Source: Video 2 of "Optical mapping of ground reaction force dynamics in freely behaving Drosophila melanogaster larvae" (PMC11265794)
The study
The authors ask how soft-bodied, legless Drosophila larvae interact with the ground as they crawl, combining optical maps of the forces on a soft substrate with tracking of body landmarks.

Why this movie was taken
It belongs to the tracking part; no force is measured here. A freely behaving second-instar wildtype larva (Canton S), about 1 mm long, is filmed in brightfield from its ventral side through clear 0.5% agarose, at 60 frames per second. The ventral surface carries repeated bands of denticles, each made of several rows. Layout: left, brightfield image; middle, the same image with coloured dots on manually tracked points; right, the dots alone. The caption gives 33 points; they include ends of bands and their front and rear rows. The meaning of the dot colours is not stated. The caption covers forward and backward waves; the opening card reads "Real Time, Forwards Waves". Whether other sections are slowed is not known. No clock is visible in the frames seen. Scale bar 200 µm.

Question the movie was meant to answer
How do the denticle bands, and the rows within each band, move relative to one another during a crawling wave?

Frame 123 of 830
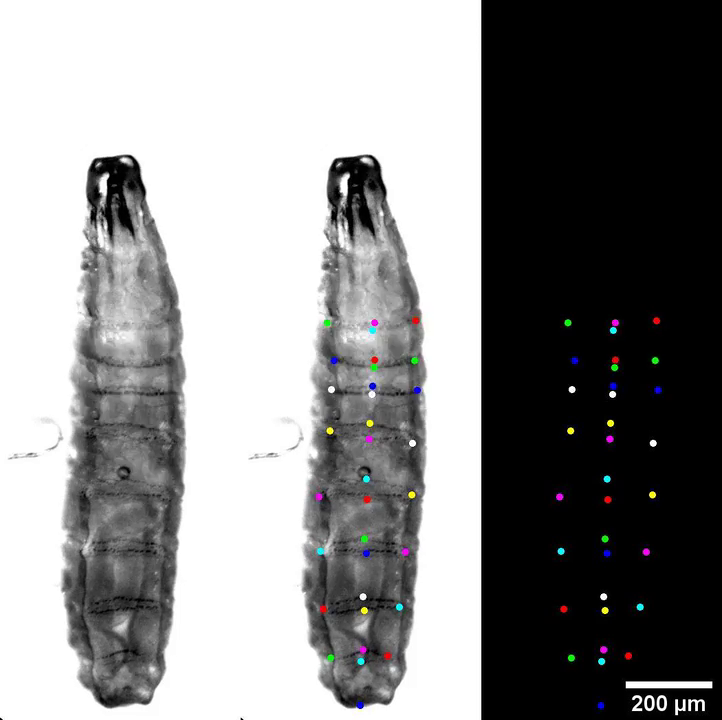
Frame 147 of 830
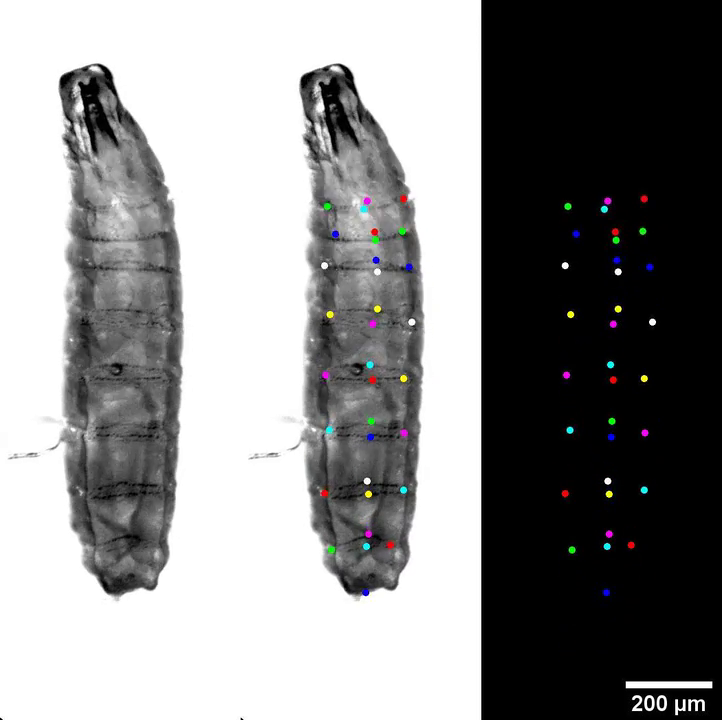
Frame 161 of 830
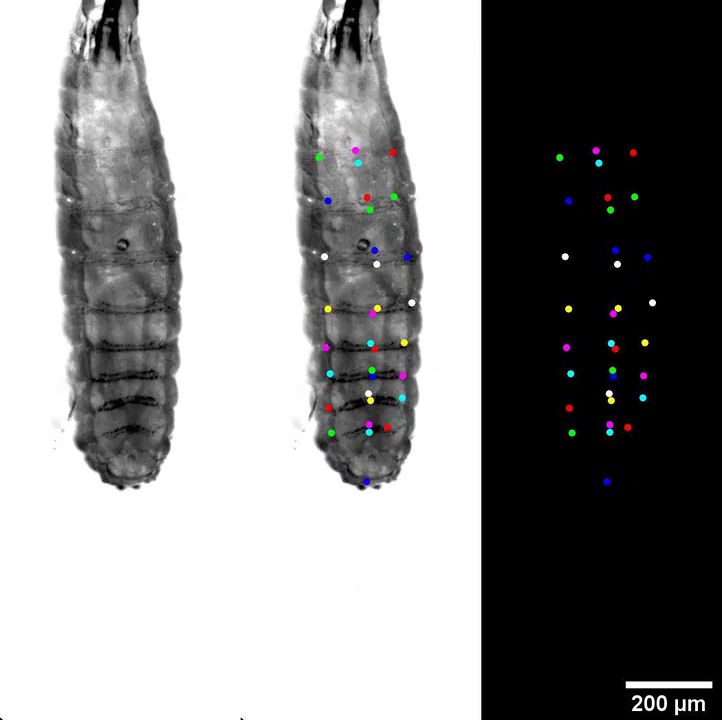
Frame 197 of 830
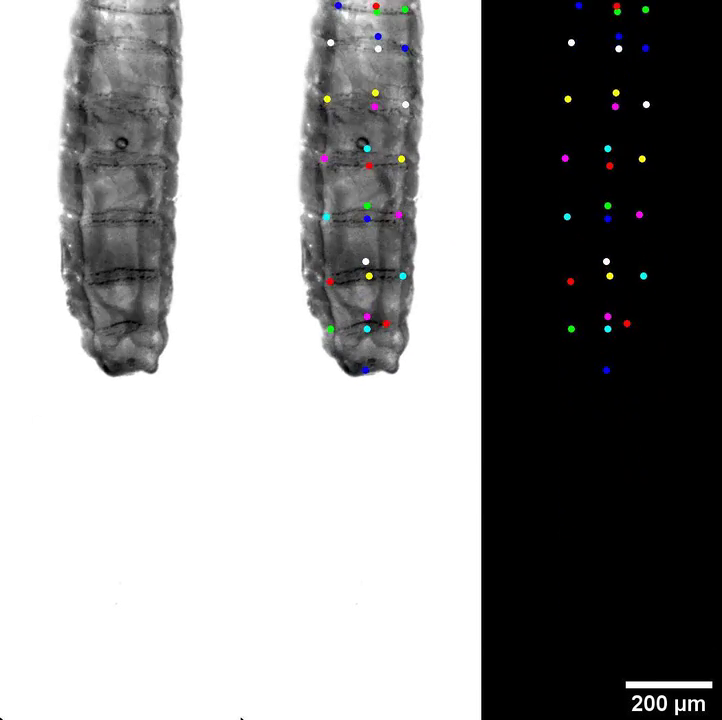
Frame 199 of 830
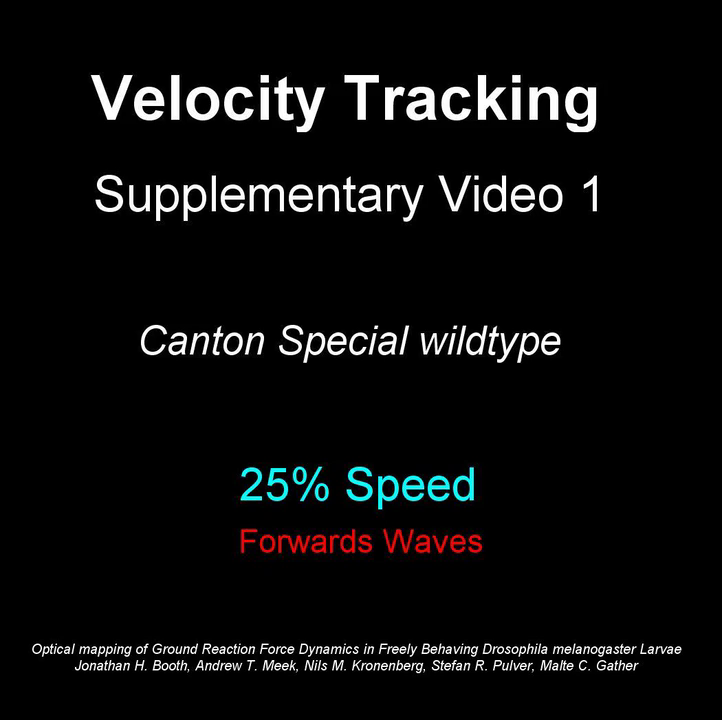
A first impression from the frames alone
The row order within a band reverses with wave direction. Seen in frames and recorded in the notes: in forward waves the rear row moves first, closes on a nearly still front row, then stops first. In the backward wave the front row does so. Inference: rows follow the travelling contraction through folding cuticle, rather than a fixed hinge built into the denticle band. It also means each band rolls off and back onto the substrate from the same edge. It rests on few strides, with weak resolution in the first bands.

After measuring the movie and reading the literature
Denticle row order flips with crawling direction
When a fly larva crawls forward, the back edge of each foot-like denticle band moves and stops first, and when it crawls backward the front edge does; the video shows this, and the source paper already reports it.

A crawling larva carries bands of small hooks under each segment. The first reader saw that the row nearest the oncoming wave moves first and stops first, so the order flips when the wave runs the other way. This is real in the clips, within small numbers: three forward waves and one backward wave.

I recovered the tracked dots and timed each row. Forward, the rear row started first in 19 of 19 band-strides at 2 px and stopped first in 19 of 19, by about 42 and 49 ms. At 1 px it is 18 of 19, and 16-17 of 19 leads exceed one frame. The lead is largest in A4-A6, about 60-80 ms, and below one frame on average in A2 and T3. Backward, the front row led both start and stop in six of eight bands, A2-A7, by roughly 50-140 ms at start; T3 and A1 are unresolved at start.

The dots were placed by hand, so I checked the brightfield image. Kymographs agree. An automatic ridge follower agreed in forward A5-A6 (10/10 strips) and backward A2-A6 (25/25). It did not confirm forward A3, and in A4 it mostly gave the wrong sign with implausibly long delays, probably because the front row is faint at rest.

The paper says all this. Figure 2 shows rear-led forward bands in 10 animals and 30 waves, the text states the reversal, and Figure 2-figure supplement 1 is titled 'Backward waves show a reversed heel toe rule', four waves in four animals. Folding in side view and landing from posterior rows are reported for forward waves.

The interpretation is partly supported. A fold that follows the wave fits, but reversal does not rule out a symmetric hinge inside the band, and horizontal tracks do not show lifting. Whether a band moving backward peels off and lands from its front edge is untested in the figures and movies I viewed.

One measure may deserve better data. The band takes a larger share of the start delay than of the length in 14 of 15 forward and 5 of 7 backward transitions, about 2.5-fold, as if planted bands hold up the start. It fades to 1.8-fold and 1.2-fold once rows have moved 16 px, and fails in backward T3 and A1. It is a lead, with no cause shown.

Overall: a correct reading of the movie and already the authors' own conclusion, so interest is low.

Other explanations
1. Manual-tracking artefact (about 3%): plateaus are perfectly flat, so points were held still by hand; but automatic ridges give the same sign in 35/35 strips of forward A5-A6 and backward A2-A6. Against me, the ridges failed in forward A3-A4.
2. Foreshortening as the band tilts (about 10% as a contributor): may add to gap closure; one outer row travels while its partner stays still. Not testable without a side view of a backward wave.
3. Uniform passage of a travelling wave with no special role for the band (about 25%): sign fits; timing fits less well. The band's share of the start delay exceeds its share of length in 14/15 forward and 5/7 backward band transitions at 2 px, median 2.5x and 2.7x. This falls to 1.8x and 1.2x at 16 px, so the excess belongs mostly to the slow start.
4. A mid-band hinge in the cuticle: not excluded, for it predicts the same reversal.

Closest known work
PMC11265794 (source, opened): the same result in both directions; nothing is left as new in the observation, only the hinge question and the band-share timing, which I did not see stated in the passages and figures read. PMC6994239 (passages opened): muscle recruitment differs between directions, and it speculates that denticle lifting may occur at different phases; no row kinematics seen. PMC9199175 (passages opened): segment boundaries as point masses with direction-dependent friction, forward crawling; no rows within a band. PMC4637366 and PMC6572865 (not opened, search only): segment-level waves.

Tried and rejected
Automatic stride finder returned only A3-A6 in the backward wave; replaced by fixed-baseline crossing for all bands. Ridge follower gave inconsistent or wrong-sign values in forward A3/A4; reported as a failed check, not as support. Video 1 sampled for which edge lifts first, not resolved. Video 3 viewed as a sheet, not measured.

